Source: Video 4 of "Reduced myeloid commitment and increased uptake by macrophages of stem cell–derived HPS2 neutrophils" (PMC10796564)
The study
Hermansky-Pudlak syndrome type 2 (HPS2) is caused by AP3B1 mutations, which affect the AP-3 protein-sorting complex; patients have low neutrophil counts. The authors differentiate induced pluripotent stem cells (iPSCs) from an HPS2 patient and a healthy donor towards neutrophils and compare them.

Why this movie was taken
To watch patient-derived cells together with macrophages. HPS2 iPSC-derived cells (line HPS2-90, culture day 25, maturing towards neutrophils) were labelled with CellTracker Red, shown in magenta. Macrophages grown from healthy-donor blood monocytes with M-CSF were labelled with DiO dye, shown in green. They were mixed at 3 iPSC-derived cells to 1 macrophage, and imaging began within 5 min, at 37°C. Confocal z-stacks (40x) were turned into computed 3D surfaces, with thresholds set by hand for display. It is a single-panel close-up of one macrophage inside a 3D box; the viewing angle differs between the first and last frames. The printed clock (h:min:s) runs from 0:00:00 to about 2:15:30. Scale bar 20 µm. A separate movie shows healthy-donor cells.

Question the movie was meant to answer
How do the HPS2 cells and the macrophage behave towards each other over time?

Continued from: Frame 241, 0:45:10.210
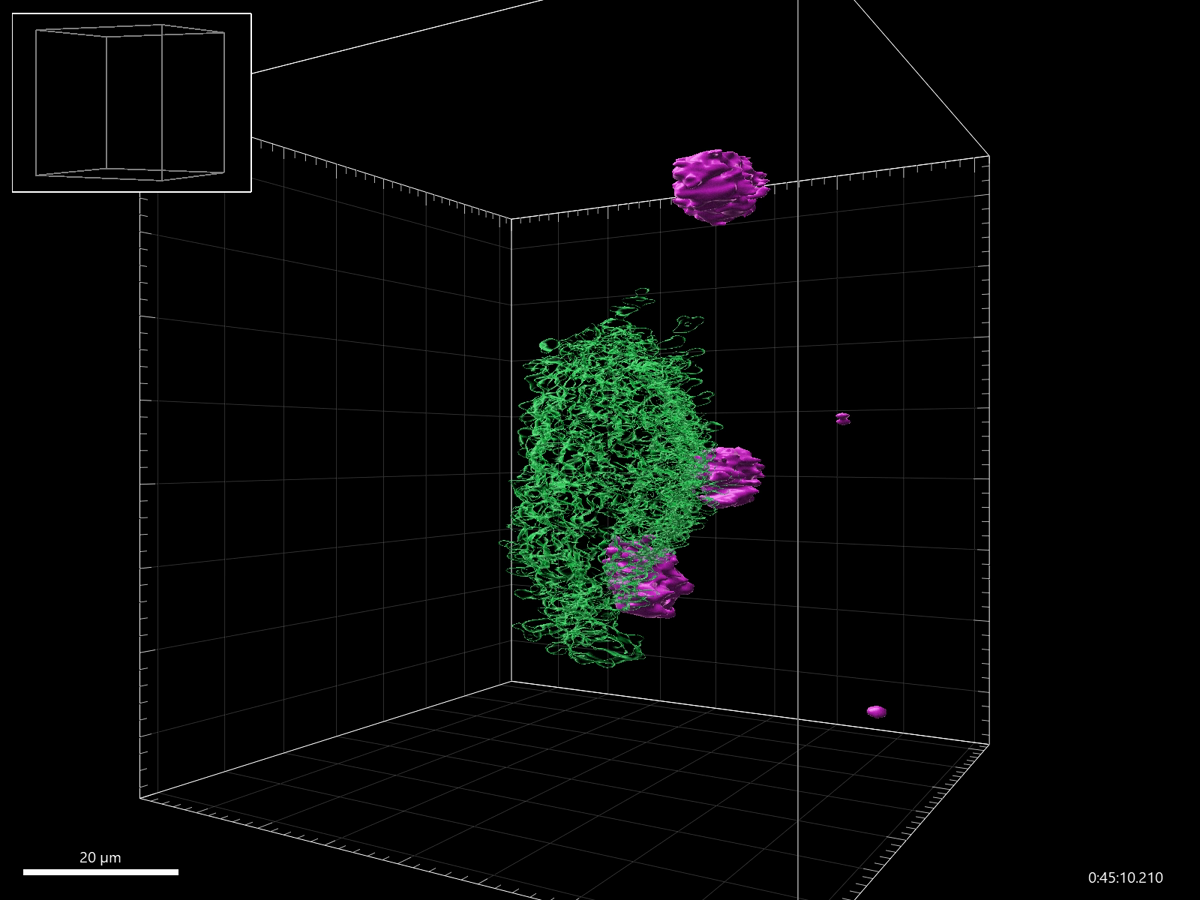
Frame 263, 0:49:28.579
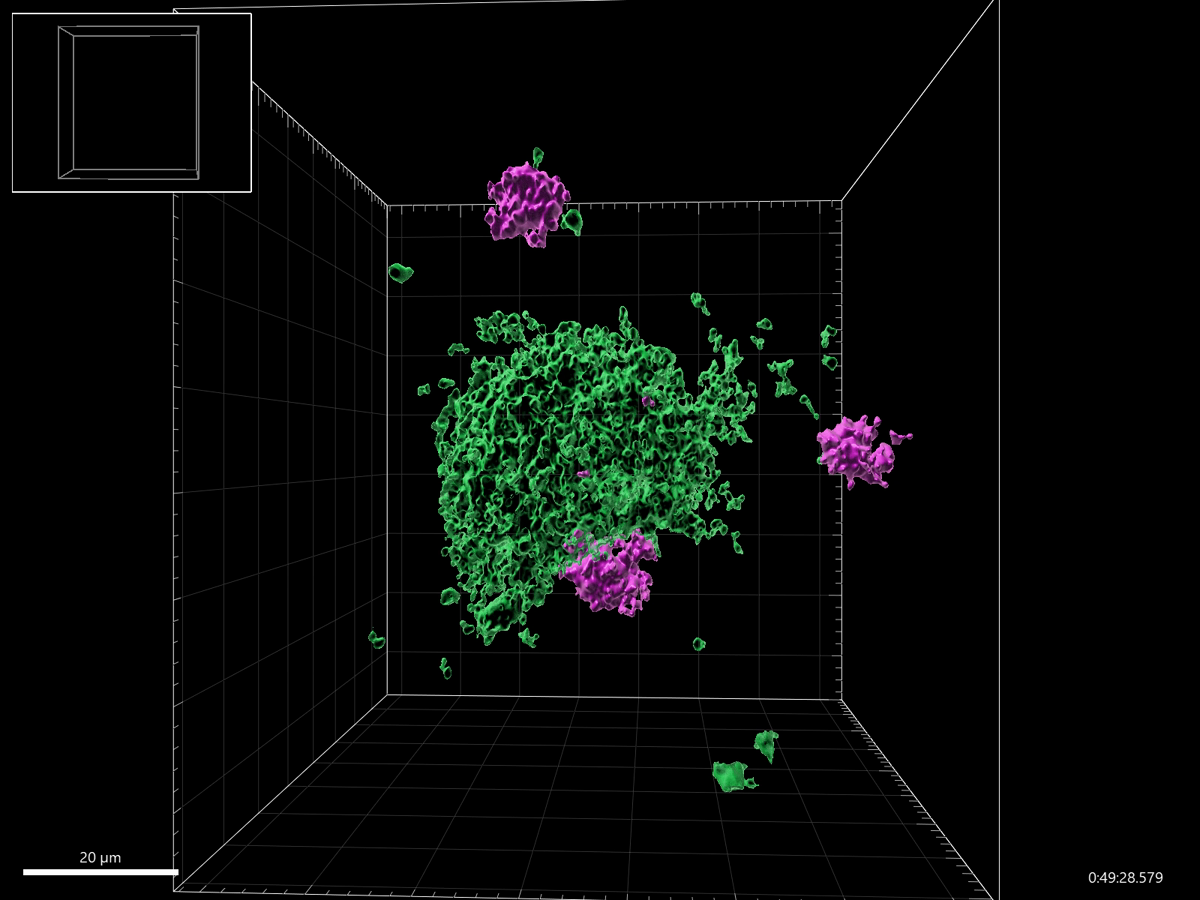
The lower HPS2 cell remains lodged in the macrophage's recess while other HPS2 cells keep moving, so this is the one sustained pairing. Its upper edge still intermingles with DiO meshwork, but most of it stays exposed; tethering or an arrested cup are both possible, and internalisation is not shown.

The flank cell moves out until the volume boundary trims it to a sliver, then returns, now irregular with a side projection, as expected of crawling or blebbing. The macrophage meanwhile builds a ragged extension on that flank, with a chain of DiO pieces reaching almost to the cell. This is probably ruffling or a thin process; targeted reaching is unproven. Another HPS2 cell, probably a newcomer that came into view as the clock restarted, crosses roughly 25 µm in about four minutes to lie beside a stationary DiO body.

Two CellTracker specks now show within the macrophage's outline. They could be nibbled fragments or debris behind it. The distant DiO bodies reappear after the clock restarts, confirming that their disappearance was display filtering, not uptake.

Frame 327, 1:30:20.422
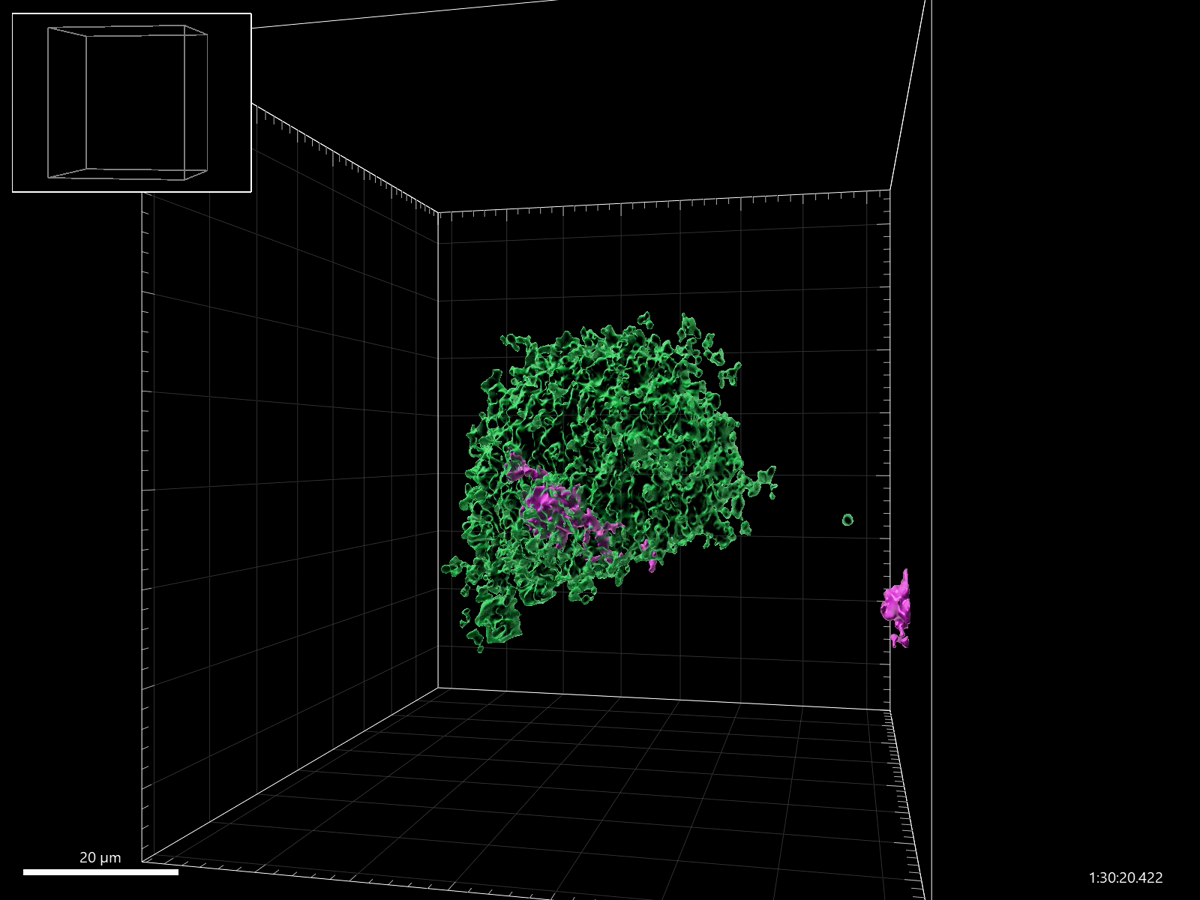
The macrophage now appears to be engulfing the lower HPS2 cell, so the recess was probably a working phagocytic cup rather than an arrested one. Progress comes in two steps. Around 0:56 DiO membrane reaches over part of the cell, which loses its compact shape, stretches along the margin and trails small CellTracker pieces; for nearly 20 minutes after that roughly a third of its visible signal lies within the macrophage's outline, with no steady gain. Between about 1:14 and 1:19 most of it passes within the mesh while the macrophage stays in place, and by 1:26 almost none is exposed from this side. A modest change of viewpoint at 1:30 keeps it inside the outline, favouring uptake, though squeezing over or under the macrophage is not excluded.

A stalled cup that finally advances by actin-driven extension would probably give this course. The cell's irregular shape could reflect compression, breakup or masking by the mesh; digestion is unproven.

Contact alone does not trigger uptake: the flank cell overlaps the macrophage's upper flank from about 0:54 and follows its margin until about 1:08. After an excursion that cell, or a similar one, passes beside the captured cell at 1:14-1:17 and leaves. Differences in surface "eat-me" signals could explain this selectivity, but they are not labelled.

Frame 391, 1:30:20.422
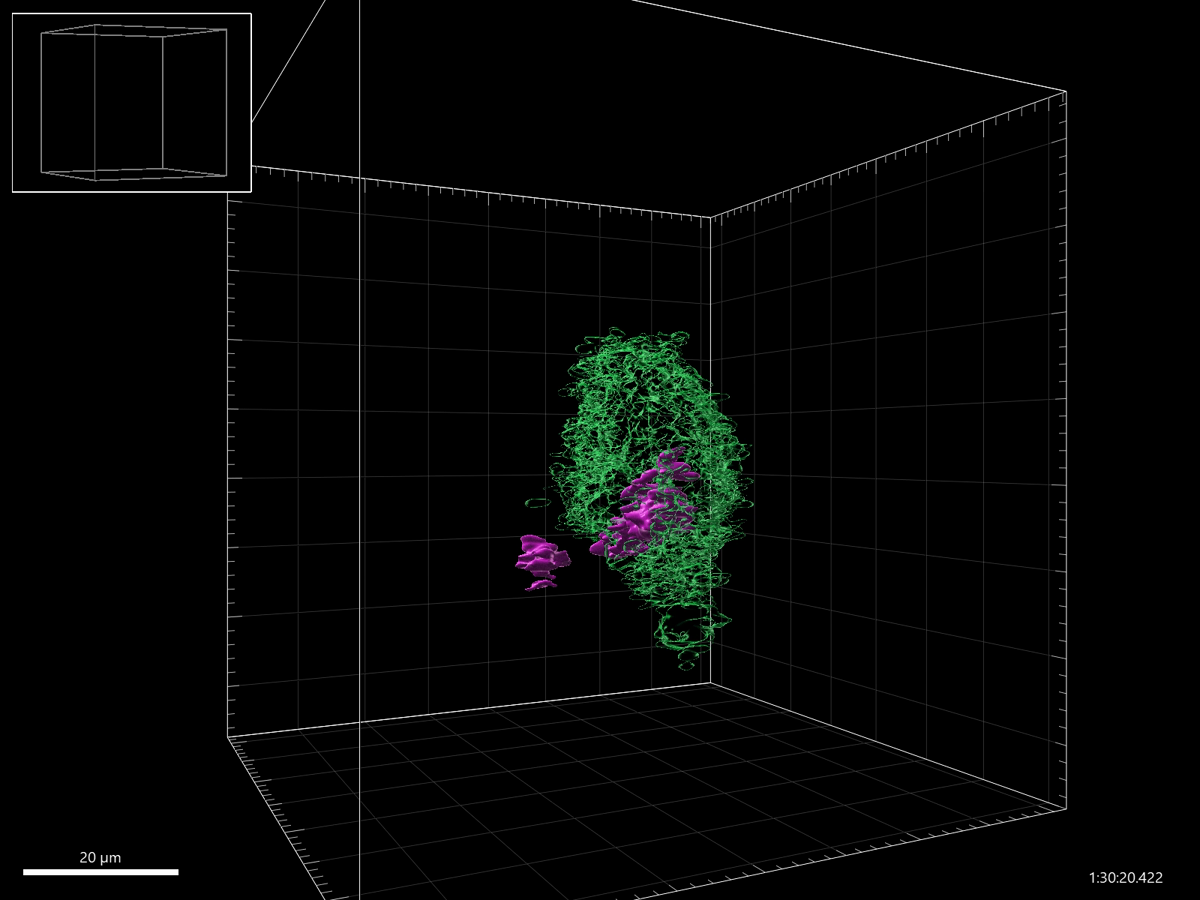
The cells have not acted, since the clock holds at 1:30:20 and only the viewpoint turns, but the turn refines the uptake reading. Edge-on, the captured HPS2 cell lies within the macrophage's own depth, close to its flatter, probably dish-facing side, with DiO mesh on both sides of at least part of it. That supports enclosure or a deep cup.

From the opposite face, however, much of the CellTracker body shows with only a few membrane strands across it, and its lower end reaches the macrophage's margin, so the cover is thicker on one side than the other. The macrophage may have spread over the cell and not yet closed the cup beneath it, or the cell may be wedged between macrophage and dish; the gappy threshold could also hide thin membrane. A sealed phagosome is not shown.

The captured cell is elongated and irregular from every angle, so its deformation is real. The other HPS2 cell stays clearly separate, its flat face being truncation at the volume edge.

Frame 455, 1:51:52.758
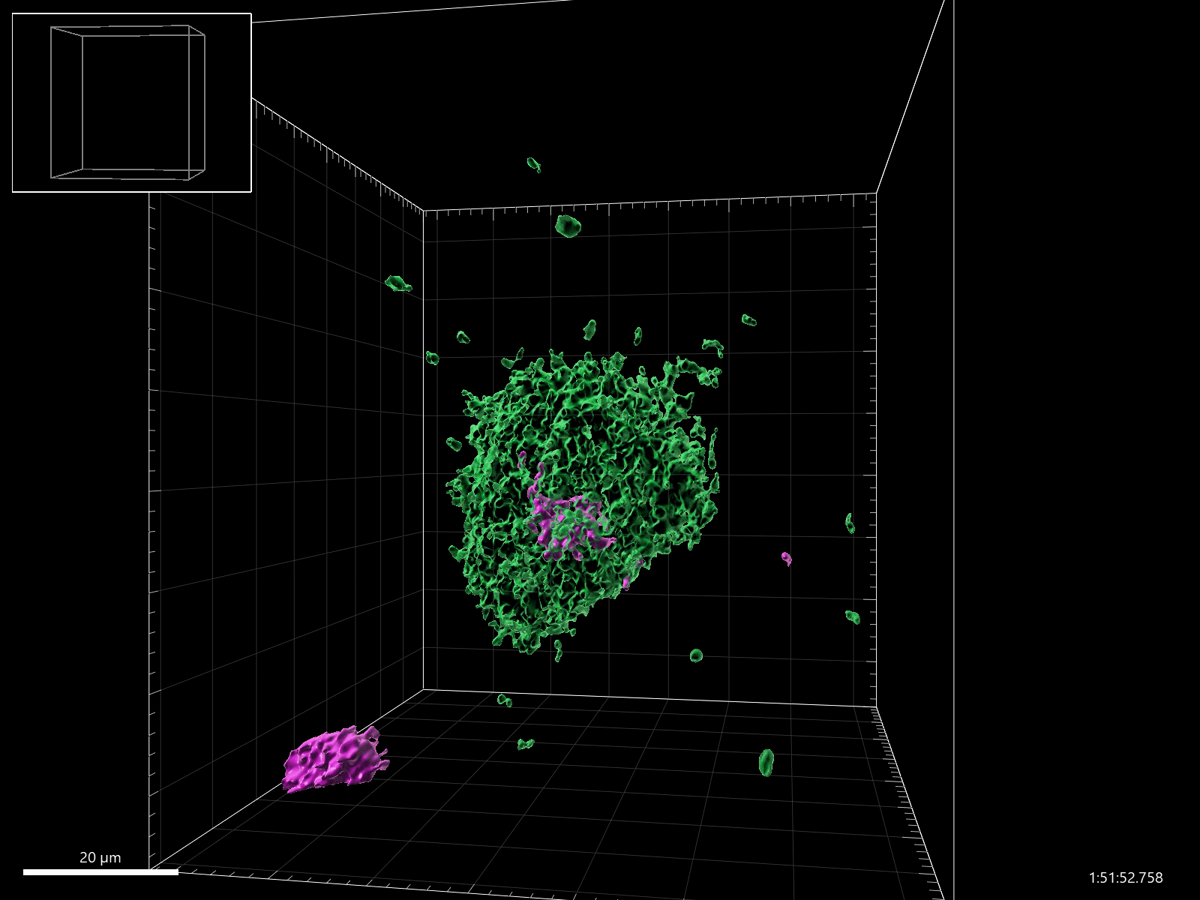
The macrophage keeps the captured HPS2 cell for another 21 minutes, which makes completed uptake more likely than wedging or a passing squeeze. The long CellTracker streak that reached the macrophage's margin at 1:30 is replaced by a more compact core by 1:37. By 1:51 this core, about 10 µm across, lies deeper within the outline, with DiO strands over its face, a thin strand trailing from it and a small piece left near the margin. Actin-driven cup closure and inward transport probably underlie this. The irregular outline could mean compression, early breakup or masking by mesh, and neither a sealed phagosome nor digestion is shown.

The macrophage also rounds up, withdrawing the narrow tail at its lower end, as expected once spreading around a target relaxes.

The other HPS2 cells stay free. The separate cell near the flank is gone by 1:37, and another appears on the opposite side; a whole, rounded cell at 1:44 is probably the same one, moving out towards the volume edge by 1:51. Close presence still does not ensure capture.

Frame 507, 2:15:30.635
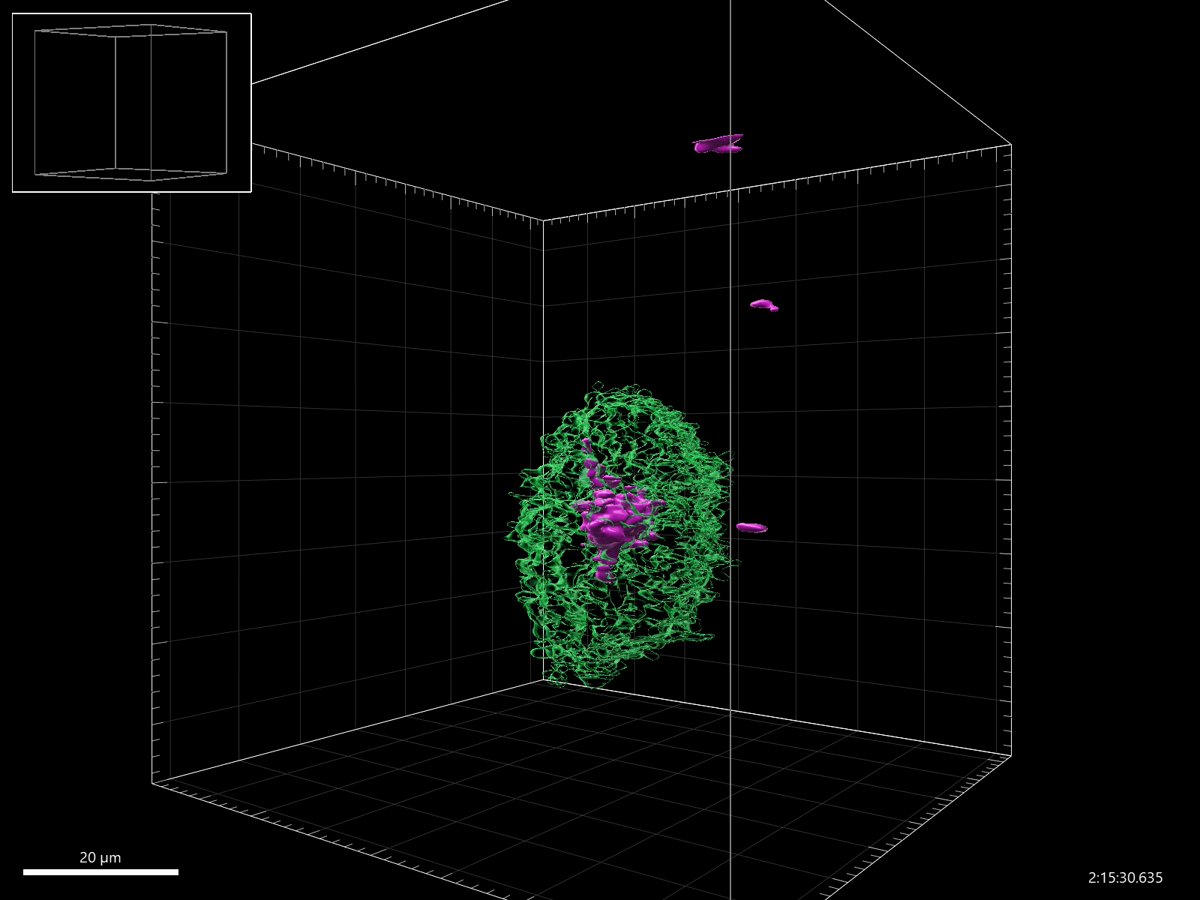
The macrophage retains the captured HPS2 cell for a further 24 minutes, so capture now spans about an hour and is most likely uptake. The CellTracker core stays near the macrophage's centre, about 10 µm across, with strands and small pieces around it that vary between time points. They could reflect early breakup, though masking by the DiO mesh remains possible. The core does not clearly shrink, so digestion is not shown.

A flank lobe spreads at 1:58-2:03 and then withdraws, leaving the macrophage more compact. The free HPS2 cell that had lingered near the volume edge passes below without capture and is gone by 2:06. Another, probably a different cell since it enters some 60 µm away at 2:08, overlaps the macrophage's opposite flank at about 2:11, moves round its upper margin and is gone by 2:14. A macrophage already holding one target thus still lets a brief encounter go.

The clock then holds at 2:15:30 as the view turns. The core stays within the macrophage's outline, whereas a speck that overlapped it separates and lies outside. Few strands cross the core's near side, so a sealed phagosome remains unproven. The outlying DiO pieces vanish together, again probably display filtering.

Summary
Macrophages clear cells by recognising surface signals, wrapping the target in actin-driven membrane and digesting it; no dye here marks those signals or digestion. At 0:00 the DiO-labelled macrophage and five rounded HPS2 cells were separate, with no whole CellTracker-labelled cell visible inside the macrophage. As soon as the clock ran, the HPS2 cells moved independently, probably by crawling, while the macrophage stayed in place and reshaped its margin. One HPS2 cell reached that margin by about 0:17, slid along it at 0:22, turned back, and had settled in a recess by 0:43-0:45. A second cell touched the flank, left, and returned for a longer contact. DiO membrane reached over part of the lodged cell at about 0:56 and then made little headway until about 1:14; most of the cell passed within the mesh by 1:19. From 1:37 its CellTracker signal was a compact core, lying deeper in the macrophage from about 1:44, with strands and small pieces around it, and it remained there at 2:15. The macrophage rounded up. The core did not clearly shrink, so digestion was not shown.

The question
The movie answers partly. The HPS2 cells move about and mostly make reversible contacts, while the macrophage holds one and most likely engulfs it. The best evidence is the comparison of 0:00 (no labelled cell inside), 0:45 (cell lodged at the margin, mostly exposed) and 2:15 (core within the mesh in the turned view), with the 1:14-1:19 frames showing the main transition. The 1:30 turn shows part of the cell still exposed on one face, and gaps in the thresholded mesh leave a sealed phagosome unproven. In the companion movie, healthy-donor cells sit against a macrophage for well over an hour, one of them dipping into its margin at 1:30 and coming out again, and none is seen to enter, although that macrophage's surface is drawn more opaque. The contrast fits greater uptake of HPS2 cells, but one macrophage per line cannot establish a difference in rate or explain the patients' low neutrophil counts.

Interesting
1. Capture was slow, stepwise and selective. The engulfed cell spent about an hour at the margin, from 0:17, and entered mostly within five minutes, while a neighbour kept to the flank for about a quarter of an hour and left. The cell may have gained an eat-me signal or lost a don't-eat-me signal; in other work, disrupting CD47-SIRPα binding increases phagocytosis even of viable cells, and eat-me signals alone are not always enough (PMC9947010). The delay is fairly certain, the cause a guess. Test with live annexin V, a caspase reporter and CD47 staining or blockade, across many pairs.

2. The captured cell changed direction and briefly stretched out with a tail before it lodged, so the macrophage may have taken a living cell rather than a corpse. Macrophages can engulf live cells, as shown for malignant B cells treated with anti-CD47 antibodies (PMC5617392). Moderately unsure, as rounded cells can also be carried by the medium and identity rests on following it between frames. Test with viability and mitochondrial-potential dyes, and caspase inhibition.

3. This cell carried a DiO-positive patch, and a similar ring later appeared against the macrophage as the patch vanished. This could be membrane exchange, adhered debris or dye transfer. Low confidence, since DiO-positive debris is scattered across the field. Test with a genetically encoded macrophage membrane marker and unthresholded, faster imaging.

